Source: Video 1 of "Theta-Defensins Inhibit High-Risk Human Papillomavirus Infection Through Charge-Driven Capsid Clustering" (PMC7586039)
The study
The authors test whether theta-defensins, small cyclic, positively charged peptides from rhesus macaques (mainly RTD-1), affect infection by high-risk human papillomavirus, and whether any effect involves the viral capsid or the host cell.

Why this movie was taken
It is the run without defensin in a set of five (particles alone, particles with 1, 2 or 5 µg/ml RTD-1, and RTD-1 alone). The sample is HPV16 virus-like particles, made with a baculovirus expression system, in suspension; there are no cells. It was recorded on a NanoSight NS300, which films light scattered by particles for nanoparticle tracking analysis of size and number. There is no fluorescent marker: brightness is scattered light. A single capsid is about 55 nm, so spots do not show its true outline. Single panel, 640 by 480 pixels, no labels, clock or scale bar; frame interval and scale are not stated. The identification rests on file name and caption.

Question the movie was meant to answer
What do HPV16 particles without defensin look like in suspension, in number, brightness, apparent size and movement?

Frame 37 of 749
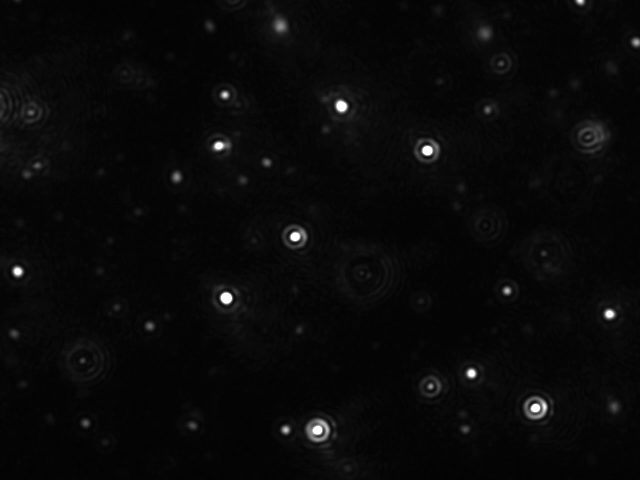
HPV16 virus-like particles hang in liquid as separate bodies, each a protein shell with no viral genome and no host cell to enter. From other work, 72 pentamers of the capsid protein L1 build a shell about 55 nm wide, and its basic surface patches bind heparan sulfate on cells, the first step of infection. In fluid, water molecules jostle such particles, and smaller ones diffuse faster; tracking uses that motion to estimate size. This run sets the baseline for asking whether cationic RTD-1 acts on the capsid itself, for example by clumping particles, rather than on the cell.

The suspension is now mostly dispersed but uneven: dozens of well-separated scatterers range from barely visible to saturated, with no large mass or network. Because scattering from particles this small rises with roughly the sixth power of diameter, a modest size difference gives a large brightness difference. The faint spots may be single capsids or very small groups, while the brightest are probably clusters, or vesicles and baculovirus carried over from production. The ringed discs are particles above or below focus, so their width is not capsid size. A single frame cannot yet show diffusion.

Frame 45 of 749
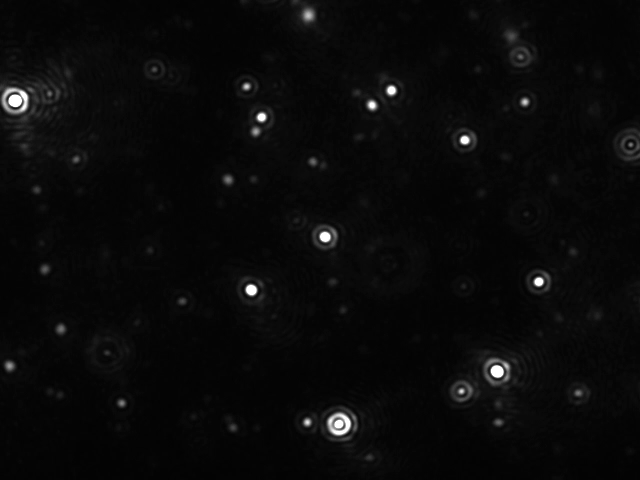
The particles are carried along together by bulk flow while each also wanders on its own. Nearly all shift the same way, and a very strong scatterer enters upstream as others leave downstream. Neighbours, however, move by unequal amounts and at slightly different angles. That spread fits Brownian motion on top of the drift, though flow speed differing with depth could add to it. Only the individual part carries size information, so tracking analysis normally subtracts the shared drift.

One saturated spot resolves into two particles that keep moving apart, and a lopsided neighbour does the same. They were probably separate particles crossing in projection at different depths, although a weak pair coming apart is possible. This qualifies my earlier reading: not every bright spot need be a cluster. Some particles brighten while others fade, probably by drifting through focus or the laser sheet rather than changing size. No lasting joining is visible, consistent with a dispersed baseline.

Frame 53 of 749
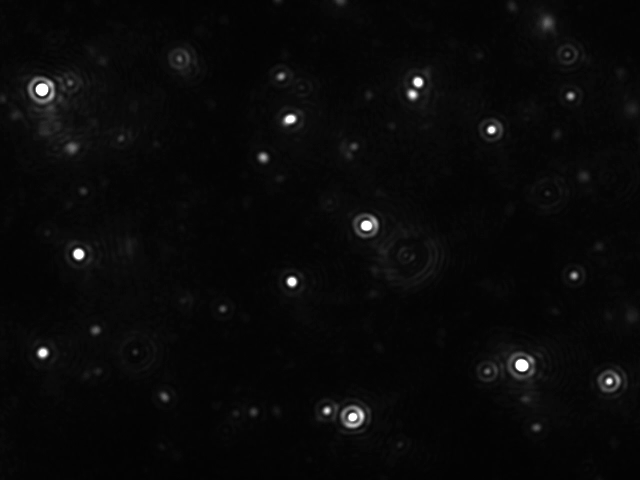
The suspension stays dispersed while the shared drift continues, and neighbouring particles shift by clearly unequal amounts, mainly because each one diffuses. One ringed, saturated scatterer moves only about a third as far as another strong one. Yet the spread of distances across all followed particles, about a quarter of the mean drift, is close to what their frame-to-frame jitter predicts over so few steps. Strong scatterers jitter nearly as much as faint ones, so they are probably only modestly larger and brightness alone does not mean slow diffusion. Flow speed varying with depth may add to this pair's gap but is not needed to explain the general spread.

Two close pairs draw nearer: one now overlaps as a single elongated spot, while the other narrows but still shows two centres. Random motion or crossing at different depths could do this. Aggregation would require the partners to keep travelling together, which these frames cannot yet show.

Another particle dims sharply and then brightens again without any visible partner, as expected for movement through the focal or illuminated depth rather than growth. Brightness at one moment is therefore a weak guide to size.

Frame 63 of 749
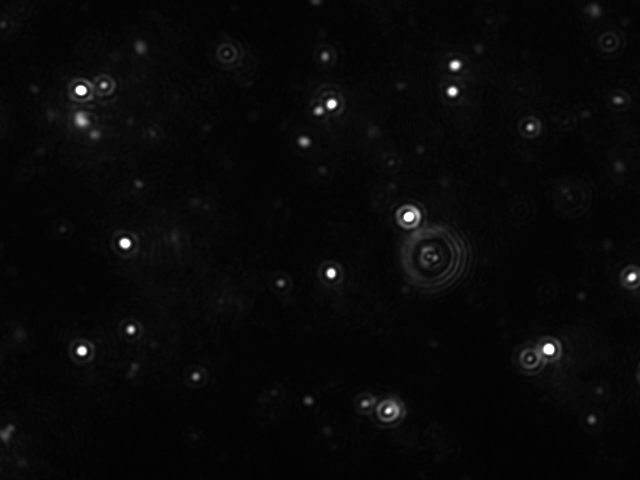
The two close pairs seen earlier have come apart, so neither had aggregated. The overlapping pair resolved into two centres and then swung round each other, while the other pair roughly doubled its gap. Independent diffusion or crossing at different depths fits better than binding. Other neighbours approach now, but none clearly joins.

Most particles still share the drift. One faint scatterer travels clearly farther and at a steeper angle than most strong ones, as expected if it is smaller and diffuses faster, though a single path is weak evidence. The broad, ringed scatterer drifts only about half as far as its sharper neighbour; its strong defocus supports slower flow at another depth.

That ringed body fades and returns repeatedly with little change in ring width, so my earlier focus explanation does not cover all flicker. Its uneven core suggests an irregular cluster or production debris, probably tumbling, though uneven illumination is possible. A lumpy scatterer also enters upstream, so irregular material may be present without defensin.

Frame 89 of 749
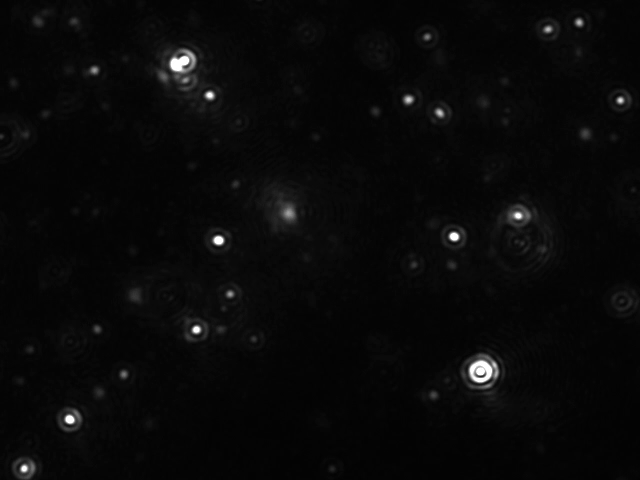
The suspension stays dispersed: companions carried by the same flow keep changing their spacing, which independent particles do and a bound unit would not. The upper-right pair swings from nearly in line with each other to side by side, narrows without merging, then widens. In the central pair the fainter partner probably falls behind. The bright group near the upper left does travel together throughout, but its members' spacing keeps changing. Two saturated bodies now overlap there, so a loose association or shared flow layer remains possible.

One strong scatterer flares, dims and flares again with little change in ring spread. An irregular body tumbling could do this, as could uneven illumination; rapid assembly and disassembly is much less likely. A diffuse patch gains a bright core while drifting, perhaps loose production debris or an out-of-focus cluster.

The broad ringed body still lags, covering about four-fifths of its neighbour's distance. Falling behind in the same direction through two intervals is unlikely to be diffusion alone, so flow at its depth is probably moderately slower.

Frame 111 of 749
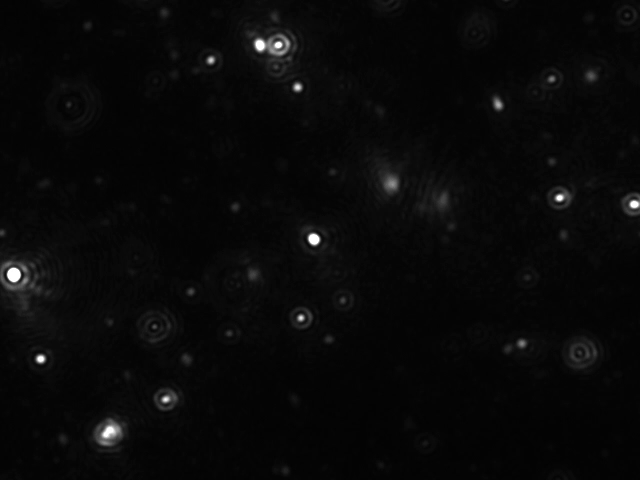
The particles stay dispersed, but two groups now test whether anything is bound. In the bright cluster first seen near the upper left, the two saturated bodies travel the same path as their ringed companion and a satellite particle. Yet the pair turns and opens from overlapping to side by side, so a rigid aggregate is unlikely; a loose association or a shared flow layer remains possible.

In the upper right, behind the pair that swung apart earlier, a faint particle catches up with the trailing member of a second pair, passes through its spot and still overlaps it as one elongated body. The faint one covers about a third more distance, which fits faster diffusion of a smaller particle, though faster flow at another depth would too. That second pair's two original members end about half again as far apart.

The diffuse patch flares to saturation, fades, then gains a dimmer neighbour that keeps pace with it. This may be loose production debris with several scattering parts, or a second out-of-focus body becoming visible. The lumpy lower-left body flickers as its core changes shape, probably from tumbling.

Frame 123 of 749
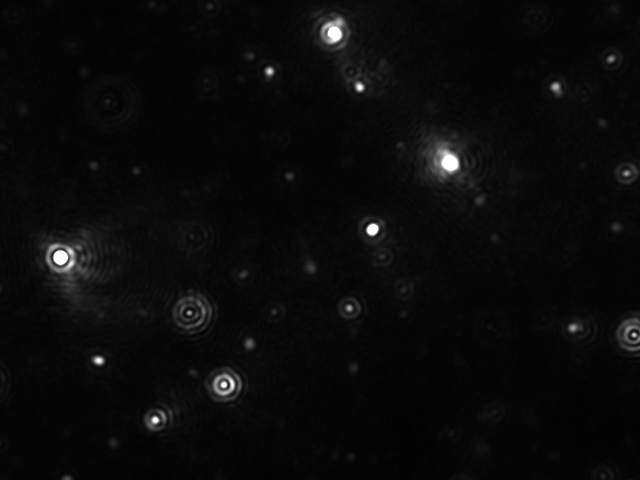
The suspension stays dispersed, and the two groups that looked most like candidates for binding now show changing internal spacing. In the upper-right couple the faint particle leaves the spot it shared with its stronger neighbour, opens a clear gap, then overlaps it again. In the bright cluster, the two saturated bodies close up until one shows only as a lobe moving around the other, while the ringed companion falls away and nears the satellite. A rigid aggregate is unlikely for either group, though a loose tether remains possible.

Strong scatterers flicker out of step, so a field-wide illumination change cannot explain it. The lumpy body switches repeatedly between two-lobed and single-cored forms, supporting tumbling, though patchy light could contribute. The diffuse patch's neighbour dissolves into fringes, so I can no longer treat it as a stable second body.

Two broadly ringed bodies upstream cover about two-thirds of the distance of sharper particles, while one downstream nearly keeps pace. Depth-dependent flow probably contributes, but ring width alone does not predict speed.

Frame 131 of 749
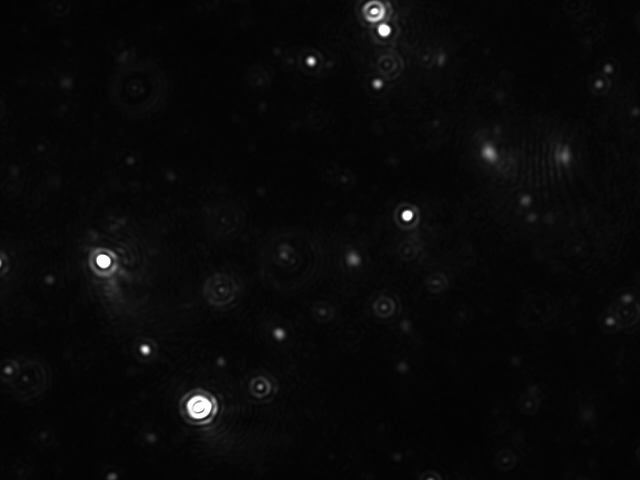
The brightest cluster is coming apart, so shared flow now explains its companionship better than binding does. Its two saturated bodies, nearly superimposed before, open into two separate centres. The ringed companion keeps pace with the drift, while the satellite covers only about half its distance. A loose tether is now less likely, though a longer one is not ruled out. The upper-right couple closes into an elongated spot, then reopens at a new angle, and a pair near the right edge widens, as independent diffusion or differing flow would produce.

The lumpy lower-left body alternates between dim, multi-lobed forms and saturated ringed ones, while its ringed neighbour dims and stays dim. This supports tumbling of an irregular cluster or debris particle, rather than growth. The diffuse patch loses its saturated core, and a second hazy scatterer becomes visible well downstream. The fringes between them are probably interference of their scattered light, not a material bridge.

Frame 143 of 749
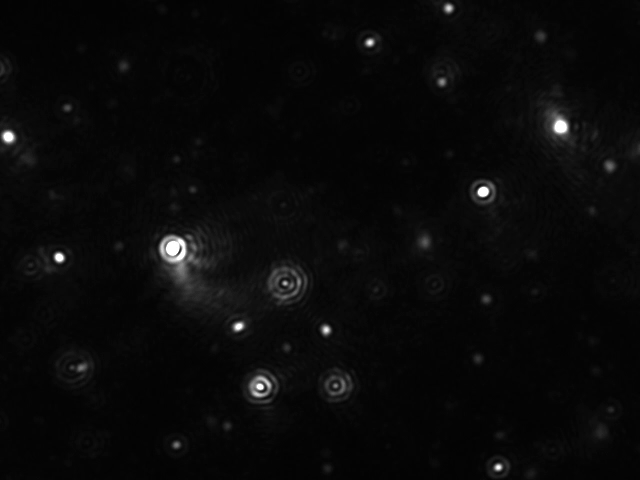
The suspension remains dispersed, and two pairs now suggest that random motion, not just layered flow, changes their spacing. In the breaking-up cluster, the satellite, which had lagged, slightly outpaces the ringed companion and now lies within its rings. Lower down, a sharp particle travels nearly twice as far as the one ahead; most of that closing comes early, then the gap nearly holds. A fixed speed difference would not produce either reversal or stalling, so diffusion probably contributes, though changing depth could too. At the lower left, a small scatterer crosses a ringed body from its trailing to its leading side, so this overlap is not yet binding.

The lumpy body collapses to a faint multi-lobed spot, then recovers, extending the evidence for tumbling. The strong scatterer upstream stays saturated while a curved haze beside it fades and returns. This may be loose production debris moving through the light sheet, although stray scattering is possible.

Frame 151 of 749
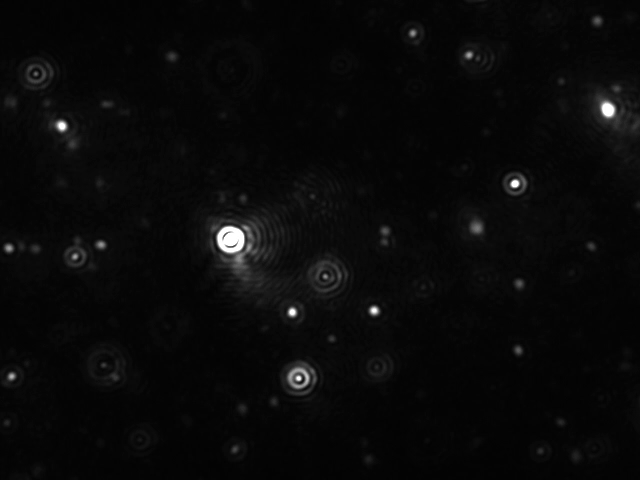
The particles remain dispersed, and their unequal travel over this interval is about what diffusion alone would give. The brightest upstream scatterer covers almost twice the distance of the sharp, ringed one far ahead. Across all followed particles, however, the spread of distances is no wider than their own frame-to-frame jitter predicts, and strong bodies jitter nearly as much as faint ones. Faster flow at the brightest body's depth is possible but not required.

The satellite inside the ringed companion's fringes swings from beside its centre to behind it, which argues against rigid binding. At the lower left, the small scatterer stays with its ringed host but shifts against the general sideways drift, widening their spacing, so a loose association is possible but unproven. In mid-field, two faint neighbours draw close while keeping separate centres.

The curved haze beside the brightest body keeps its orientation and now weakens and recovers along with that body. This weakens my loose-debris reading: stray scattered light is now more likely, though attached material is not excluded.

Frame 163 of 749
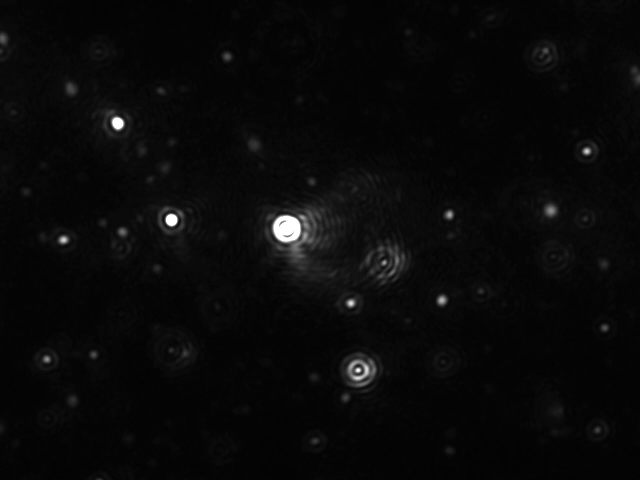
The suspension stays dispersed, and a reversal in relative travel again points to diffusion. The sharp, ringed particle far ahead, which had covered about half the distance of the brightest body, now outpaces it by roughly 40% and drifts at a steeper angle. Fixed flow layers cannot produce that reversal, although a change of depth could contribute. The shared flow itself has been quickening, and now carries particles more than half again as fast as in the opening frames.

The two faint mid-field neighbours nearly double their spacing, so their approach was not binding. The upper-right satellite swings from behind its ringed companion, round its side, and into its central rings. Their spacing varies too much for a rigid unit, though a loose tether remains possible.

The lumpy body flares, collapses into a dim multi-lobed form and recovers while the ringed particle ahead brightens out of step, further supporting tumbling. The brightest body's haze again fades and returns with it, strengthening the stray-light reading.

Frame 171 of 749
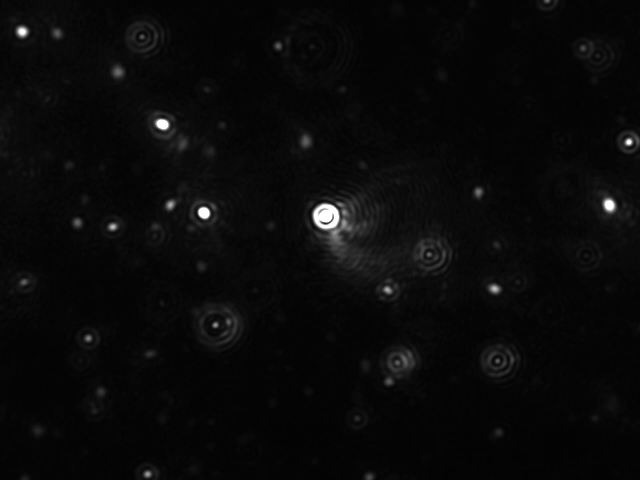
Random motion still appears to be rearranging the dispersed particles on top of their shared drift. The strong left-hand scatterer and its fainter trailing neighbour close, open and close again, ending about a third nearer; the faint one travels farther and at a steeper angle. A fixed speed difference would not produce that reversal, although changing depth might. The brightest body and the sharp, ringed particle far ahead now travel almost equally, so their earlier differences were not a stable marker of size or flow.

In the upper right, the satellite leaves its companion's central rings and falls behind as a separate centre, further weakening the tether idea. At the lower left, a small scatterer, probably the same one as before, stays within its ringed host while swinging around its leading side. It remains the better candidate for loose association.

The strong left-hand particle dims deeply, then recovers with similar rings. Tumbling or patchy illumination fits better than assembly and disassembly.

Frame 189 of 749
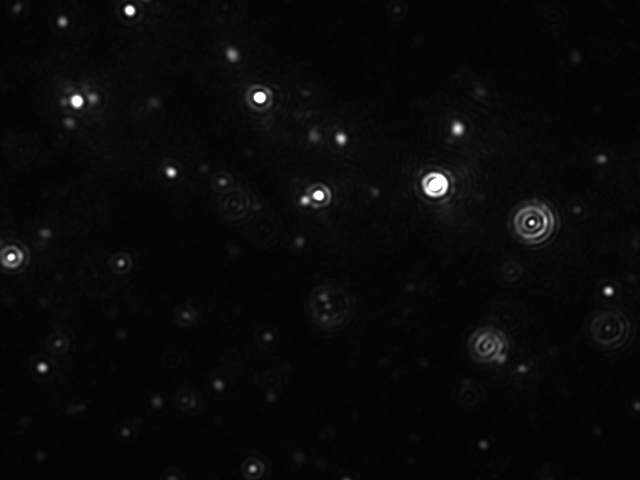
The suspension remains dispersed, although a bright scatterer now enters upstream with several faint satellites, a new candidate cluster. Its lower satellite slips from slightly ahead to slightly behind, so this is not a rigid unit. A brief dimming of the bright core leaves the satellites visible, so it reflects that particle rather than the whole group. The earlier upper-right couple leaves the field, so its tether question stays open.

One strong left-hand particle and its fainter trailing neighbour separate slightly, then close to near contact but keep two centres. Diffusion with some flow difference could do this; binding is not shown.

Within the lower-left ringed host's fringes, the small scatterer swings from ahead of the core to beneath it. A second faint scatterer meanwhile catches up from behind and passes into the rings. As the rings fade, three dim spots lie together. They are probably separate particles overlapping in projection, not one body breaking up.

The brightest body dims and largely recovers, but its haze stays weak. Stray light that depends on position in the beam fits better than material firmly attached to it.

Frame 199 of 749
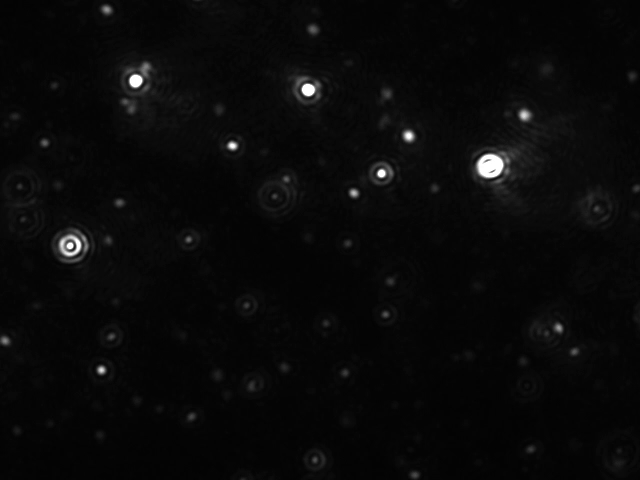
The particles keep mixing independently within their shared flow, and the closest pair again fails to bind. The mid-field scatterer and its fainter trailing neighbour overlap as one elongated spot, then separate to about twice their starting gap. Diffusion fits this reversal, although changing depth may contribute.

The three spots at the former lower-left host also spread: the outer two drift along together but end about half again as far apart, while the middle one and the broad rings fade from view. Separate particles crossing in projection, or a loose group opening, fit this best.

The new bright cluster remains the stronger candidate for association. Its leading satellite swings from ahead to the side while staying close, while its lower satellite resolves into two faint particles. Shared flow could still explain this.

The brightest body's haze returns, so its persistent weakness was temporary; haze and body now flicker together, again favouring stray light. One broadly ringed body dims, flares again and then dims once more, probably from tumbling or uneven illumination.

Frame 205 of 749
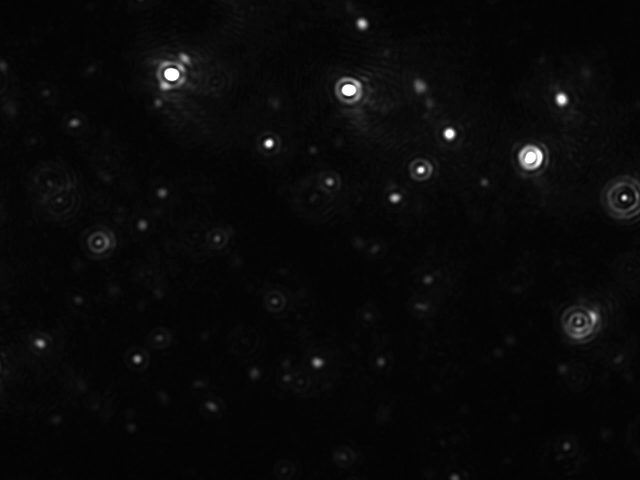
The suspension stays dispersed, but the new bright cluster now separates into one possible association and some freer neighbours. Its leading satellite holds nearly the same spacing and angle to the bright core as both drift. Of the two faint particles below, one closes to roughly half its starting distance from the core while the other trails. Independent diffusion probably contributes, and the approach is not yet binding.

The far-right ringed body brightens, almost vanishes, then returns with similar rings, while the strong left-hand one dims early and stays dim. This out-of-step flicker again fits tumbling or patchy illumination better than assembly.

The brightest body loses most of its haze as similar fringes appear beside the next strong scatterer upstream. That favours stray light over material attached to the brightest body.

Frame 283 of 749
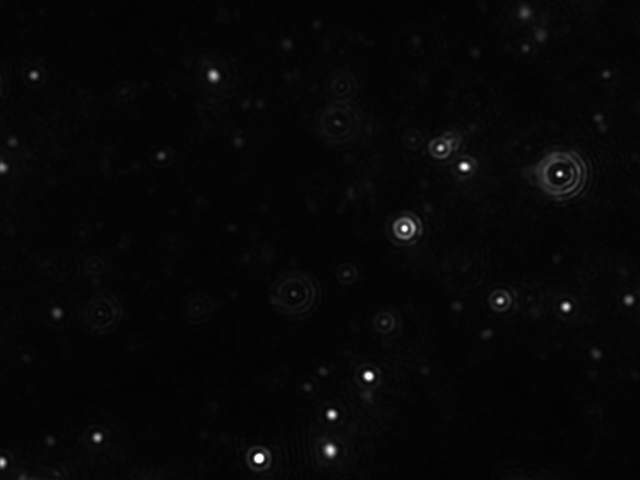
Bulk flow has now replaced almost the whole sampled population, so this is largely a fresh set of particles, and it is again dispersed. The flow is still quickening and now carries particles about twice as fast as in the opening frames, which shortens the time each can be followed. Particle behaviour cannot tell whether pump or warming drives it. No network or growing mass forms.

My possible association in the bright cluster looks weaker: its leading satellite swings round the core, then a neighbour, probably that satellite, pulls well clear before the core leaves the field. A rigid unit would not do this.

A newly arrived strong scatterer repeats the test. Two satellites first trail close behind it, then lie on opposite sides; the lower one passes beneath and ends clearly separated ahead. Diffusion within the shared flow fits best, though a loose tether is possible.

The broadly ringed body now near the leading edge almost vanishes midway, then returns brighter. Tumbling or patchy illumination explains that better than growth. Fewer saturated bodies now probably reflect uneven sampling of rare large scatterers and fading, not dissolution.

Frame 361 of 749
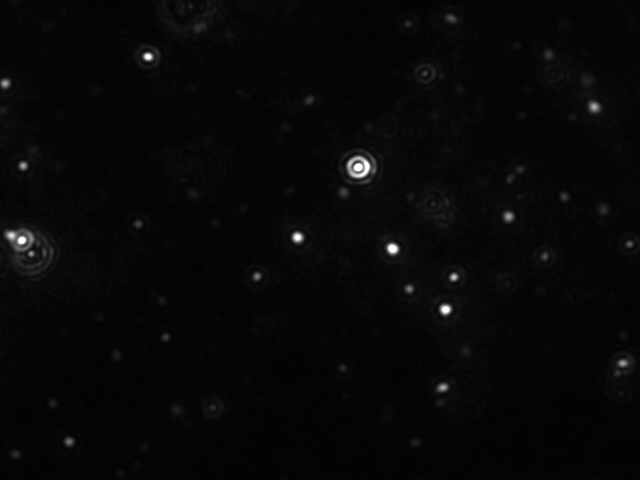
The suspension remains mostly dispersed, but the flow, now levelling off at about twice its opening speed, has again replaced most of the field and brought in one very strong scatterer. This body outshines a sparse set of neighbours, so it is probably a cluster, vesicle or carried-over baculovirus rather than a single capsid. The defensin-free baseline therefore includes such bodies, and one alone in a treated run would not show RTD-1-driven clumping.

It enters saturated, with haze and fringes, then dims to a ringed core and partly recovers. A changing position in the light sheet, focus or tumbling explains this better than shrinkage. Its haze disappears as it dims, again favouring stray light. It first gains on a ringed particle ahead, then loses ground, so a fixed speed difference is insufficient; diffusion or changing depth probably contributes.

In mid-field, what is probably one close pair ends about twice as far apart, so it shows no lasting binding. A tight group of three or so scatterers has just appeared upstream, but crossing in projection remains possible.

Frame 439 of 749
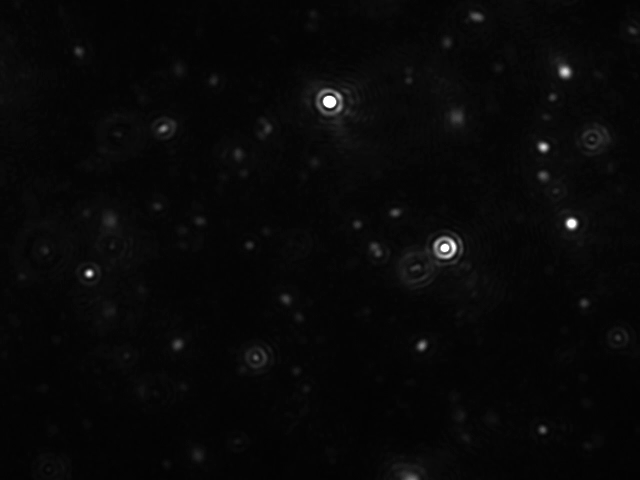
The flow has again replaced most of the suspension, and the tight group flagged last time opened as it crossed, so projection or at most loose association explains it better than aggregation. Its broadly ringed member slipped behind the bright core and faded. A smaller satellite moved from behind the core to below and behind it, held a similar distance for a while, then ended at nearly twice that gap. Diffusion within the shared flow could do this. The core itself alternated between saturated and dim, ringed forms without visibly gaining a partner.

Another strong scatterer entered two-lobed, became a round, ringed body, turned lumpy again midway and then rounded once more. That repeated change favours a tumbling cluster or carried-over production debris, though two overlapping particles remain possible. A third strong body stayed saturated as it drifted. Such very strong scatterers keep arriving without defensin, though still as a minority.

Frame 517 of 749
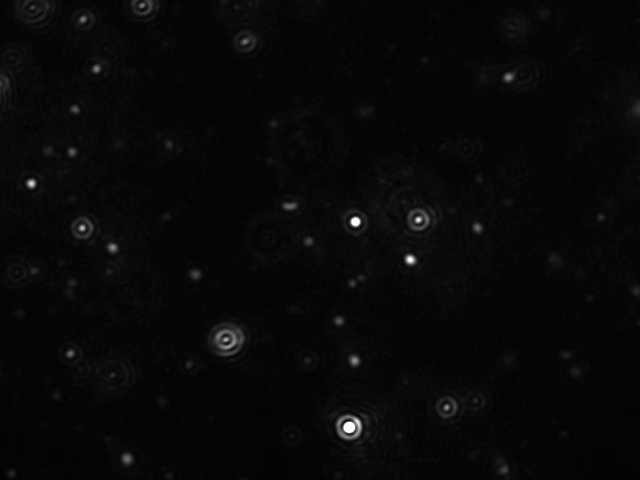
The suspension stays dispersed as flow again renews most of the population, and the most striking encounter looks like passage at different depths. A very broad, ringed body with an uneven core enters upstream, probably a large cluster or production debris, although overlapping particles are possible. A saturated scatterer behind it gains and reaches its fringes. The broad body then fades to faint rings, while the other emerges with its own round core, so no capture is evident. The saturated one simply keeps pace with the general drift, while the broad body falls behind by about a fifth. Its strong defocus places it well away from the focal plane, where the flow is probably slower.

Lower down, a strong scatterer approaches a fainter neighbour ahead until their gap is roughly halved, then nearly holds. They keep two centres, making this a new but unproven candidate for association.

Several saturated bodies dim to ringed forms, while the strongest one low in the field stays bright. Changing focus, tumbling or uneven light explains this better than dissolution.

